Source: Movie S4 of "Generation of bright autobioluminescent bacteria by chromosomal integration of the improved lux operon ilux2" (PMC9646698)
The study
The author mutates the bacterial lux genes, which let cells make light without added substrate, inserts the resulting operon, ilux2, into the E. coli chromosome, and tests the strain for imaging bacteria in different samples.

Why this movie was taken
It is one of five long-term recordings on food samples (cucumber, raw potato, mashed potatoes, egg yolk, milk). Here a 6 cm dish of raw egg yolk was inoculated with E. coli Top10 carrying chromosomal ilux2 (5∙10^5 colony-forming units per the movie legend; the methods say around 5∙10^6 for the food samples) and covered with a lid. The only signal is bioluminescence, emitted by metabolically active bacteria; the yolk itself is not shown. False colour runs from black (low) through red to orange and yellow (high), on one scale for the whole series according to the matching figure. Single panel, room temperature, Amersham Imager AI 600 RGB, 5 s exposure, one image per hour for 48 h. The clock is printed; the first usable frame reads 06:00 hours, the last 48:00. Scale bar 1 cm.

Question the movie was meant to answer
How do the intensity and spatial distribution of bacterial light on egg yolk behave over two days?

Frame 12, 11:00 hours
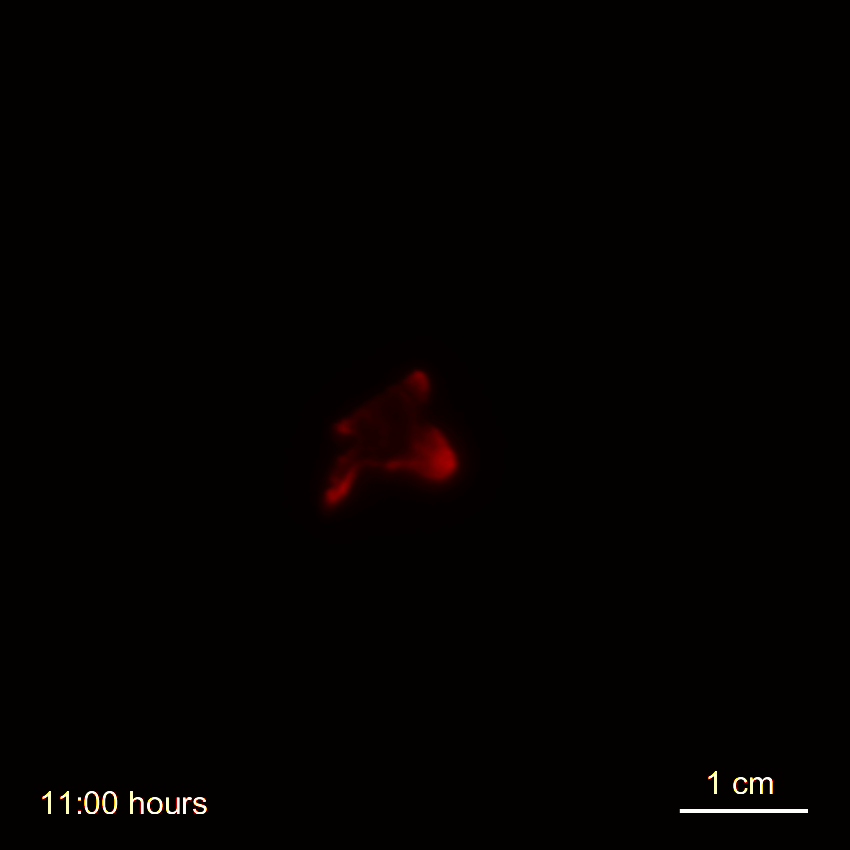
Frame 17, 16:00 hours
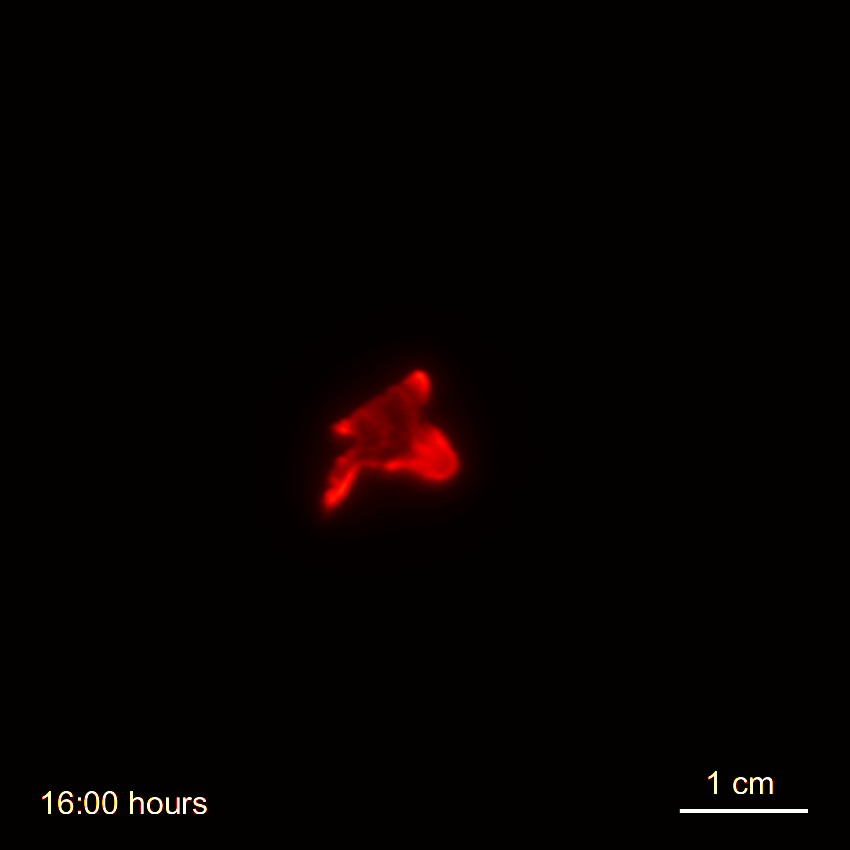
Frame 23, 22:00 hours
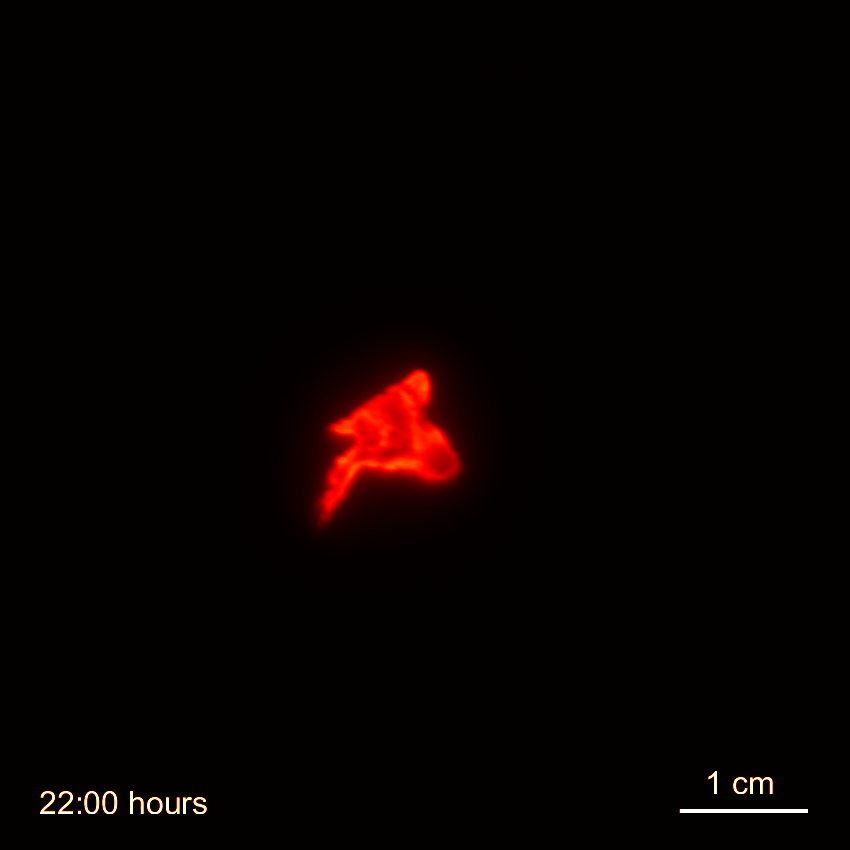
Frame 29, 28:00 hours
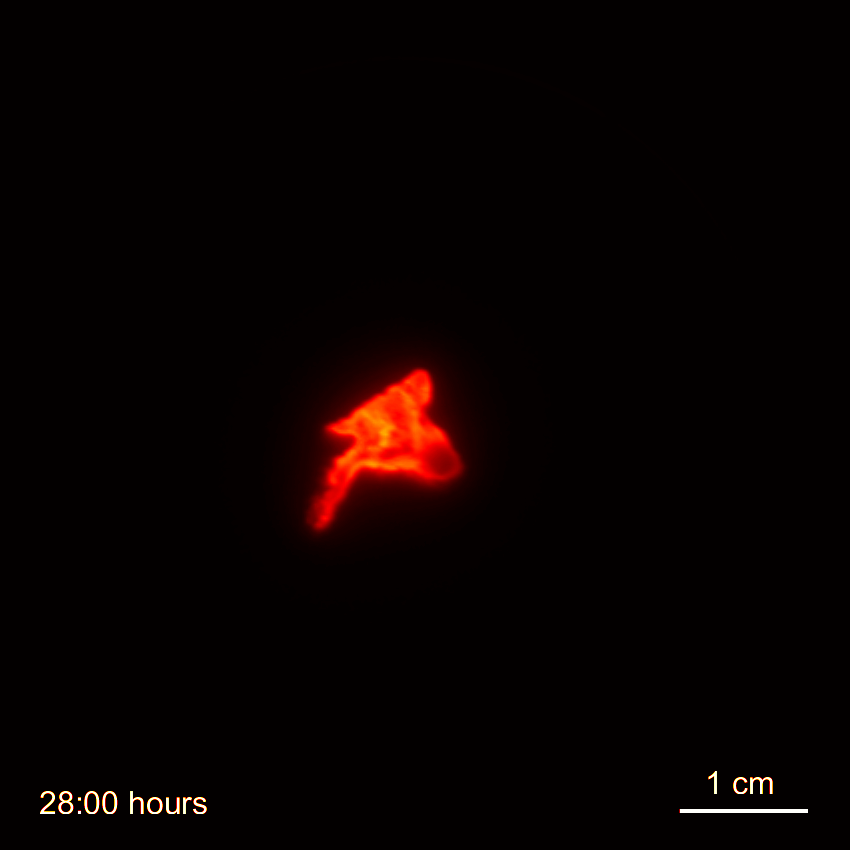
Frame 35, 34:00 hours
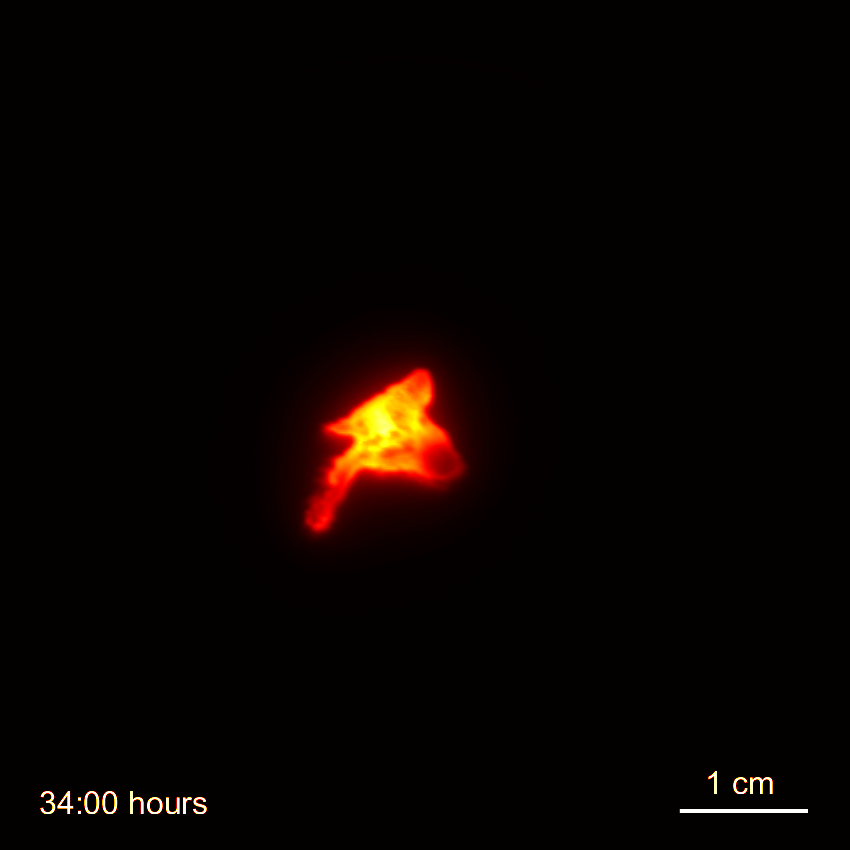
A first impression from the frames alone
Early light predicts late light inversely: dense deposits become the low-activity zones, and sparse areas end with the highest output. Seen: at 11 h the broad patch, tail and tips are brightest and the region between them is faint. At 36-40 h the formerly faint region far exceeds any level the dense deposits ever reached, while the broad patch, outer tail and, more weakly, the tips remain lower and roughly keep their early positions. If light simply tracked cell number, starting density should raise or equalise the final level, not reverse it. Inference: crowded cells may have used up oxygen or a nutrient, or acidified the yolk, before a later high-output state, and then been locked out of it. Sparse cells, with more divisions still to make, may have entered that state. The known dependence of lux on oxygen and reduced flavin allows this but does not predict lasting memory of deposit density.

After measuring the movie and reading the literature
Early-bright bacteria join less in later glow surge
In one smear of glowing E. coli on egg yolk, the patches that lit up first levelled off early and took little part in a second rise in light at 27-36 hours, while the region that began faintest became the brightest; by 48 hours the reversal was gone except for one persistently dark patch.

The tests that would prove the cause cannot be run here: there are no cell counts, no graded-density spots, and no oxygen, pH or depth readings. Everything below rests on one smear. Early light stands in for density, imperfectly, because the faint interior also rises more slowly at matched light (0.34 against 0.41-0.47 per hour).

The bacteria were laid on the yolk unevenly. A broad patch, a tail and two tips light up first; the sheet between them is about five times fainter than the core at 11 h. The early-bright patches stop first. The broad core peaks at 73 units at 16 h and becomes a dark disc; tail and tips pause at about 99-115 around 18-25 h. By 24 h nearly all regions are level (98-111 in seven of eight brightness bins). The sheet slows to 1.8 units per hour near 25-26 h, then accelerates to 16, reaching 212-242 at 36-39 h.

The firmest result is this second gain. Among places equally bright at 24 h, the gain from 27 to 36 h falls from 98 to 21 as 11 h light rises. The correlation is -0.66, stays at -0.62 after allowing for position (p=0.002 against equally blotchy random maps), and survives removal of any one dense region.

Several measurements go against the broad claim. At 48 h early and final light correlate positively (+0.41); only the broad core remains low. Including the dim rims removes or reverses the 38 h correlation. Nine hand-picked regions give -0.92 for peak light, but the tenth, the outer tail, brings it to -0.50, p=0.14. Peak light shows little link in two of four distance bands. Within the sheet, ridges bright early stay locally brighter to about 34 h.

None of four other movies repeats the whole pattern. Mashed potato reverses in rank, with its early-bright centre darkening first, but its peak does not depend on early light and no second surge occurs. Cucumber, potato and milk do not show it clearly.

Ordinary crowding is the best reading: dense cells reach a resource limit first, as the author proposes for the centre, and successive light phases and lower light per cell in denser or thicker samples are published. Cells starting deeper in pigmented yolk remain a real rival. The paper's figure stops at 24 h, before the surge. What is left as new is that the size of a second light phase depends on early brightness. Spots of graded density on yolk of equal depth, with counts and oxygen readings, would settle it.

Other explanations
(1) Geometry, 15%: dense deposits happen to lie at the perimeter. 38 h light follows distance from the edge (rho 0.86) and gain follows it too (0.60). The early-light effect on gain survives conditioning on distance to edge and centre (-0.62, p=0.002), but for peak it is weak in two of four bands; one smear cannot separate them fully.
(2) Depth or optics, 20%: yolk pigment and turbidity absorb blue-green light (established knowledge). Interior cells may start deeper and reach the surface or air later; this would explain faint start, slower rise and late surge together. Dense blobs might sink. Against: fine ridges in the interior are already resolved at 11-15 h, and the interior falls again after 38 h. The photograph shows only plain yolk. Not excluded.
(3) Altered lux chemistry, such as lipid or aldehyde supply from yolk, about 5%; untestable here.
(4) Display or halo artefact: halo from the bright interior would raise dense patches late and halo from dense patches would raise the early interior (halo 2 px outside: 5 at 11 h, 33 at 38 h); both hide the effect. Saturation touches only the interior peak. Rejected as main cause.

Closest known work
Nearest: PMC9646698 (source, opened): same data, depletion first at centre; nothing on early light against later gain.
PMC9496673 (passages opened): constitutive and Cd-responsive lux E. coli give successive light phases tied to amino-acid then carbon use; liquid culture, no density map.
PMC11591670 (passages opened): lux E. coli in hydrogel; light per cell falls with gel thickness or cell number, attributed to nutrient or oxygen; no growth, no lateral pattern.
PMC8579308 (passages opened): E. coli colonies become mostly anoxic by about 24 h, with metabolite exchange; no lux, no variation in deposit density.
PMC4351626 (passages opened): review; initial load in solid food sets colony size and spacing while final population is reported equal across loads; colonies, not light.
PMC5549765 (abstract passage only): inter-colony competition and cell death give a non-monotonic relation of colony number to total cells; no light.
PMC12806025 opened, not relevant.
Left as new: a second light phase whose size, at equal 24 h light, falls with early brightness within one continuous smear.

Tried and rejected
Inverse rule at each pixel: rejected. First high-pass test was contaminated by edge fall-off and was redone with a masked filter. 'Sparse areas end with the highest output': rejected at 48 h. Lasting lock-out of all dense deposits: rejected, true of the broad core only. Early light as pure cell number: not supported, since the interior rises more slowly at matched light, although 8-bit steps and halo limit this; at the same clock hours from 7-8 h on the interior rises as fast or faster. Drift: main outlines stay in place while the tail extends and edges spread slightly, so late tail values mix in displaced material. Halo or saturation as main cause: rejected.

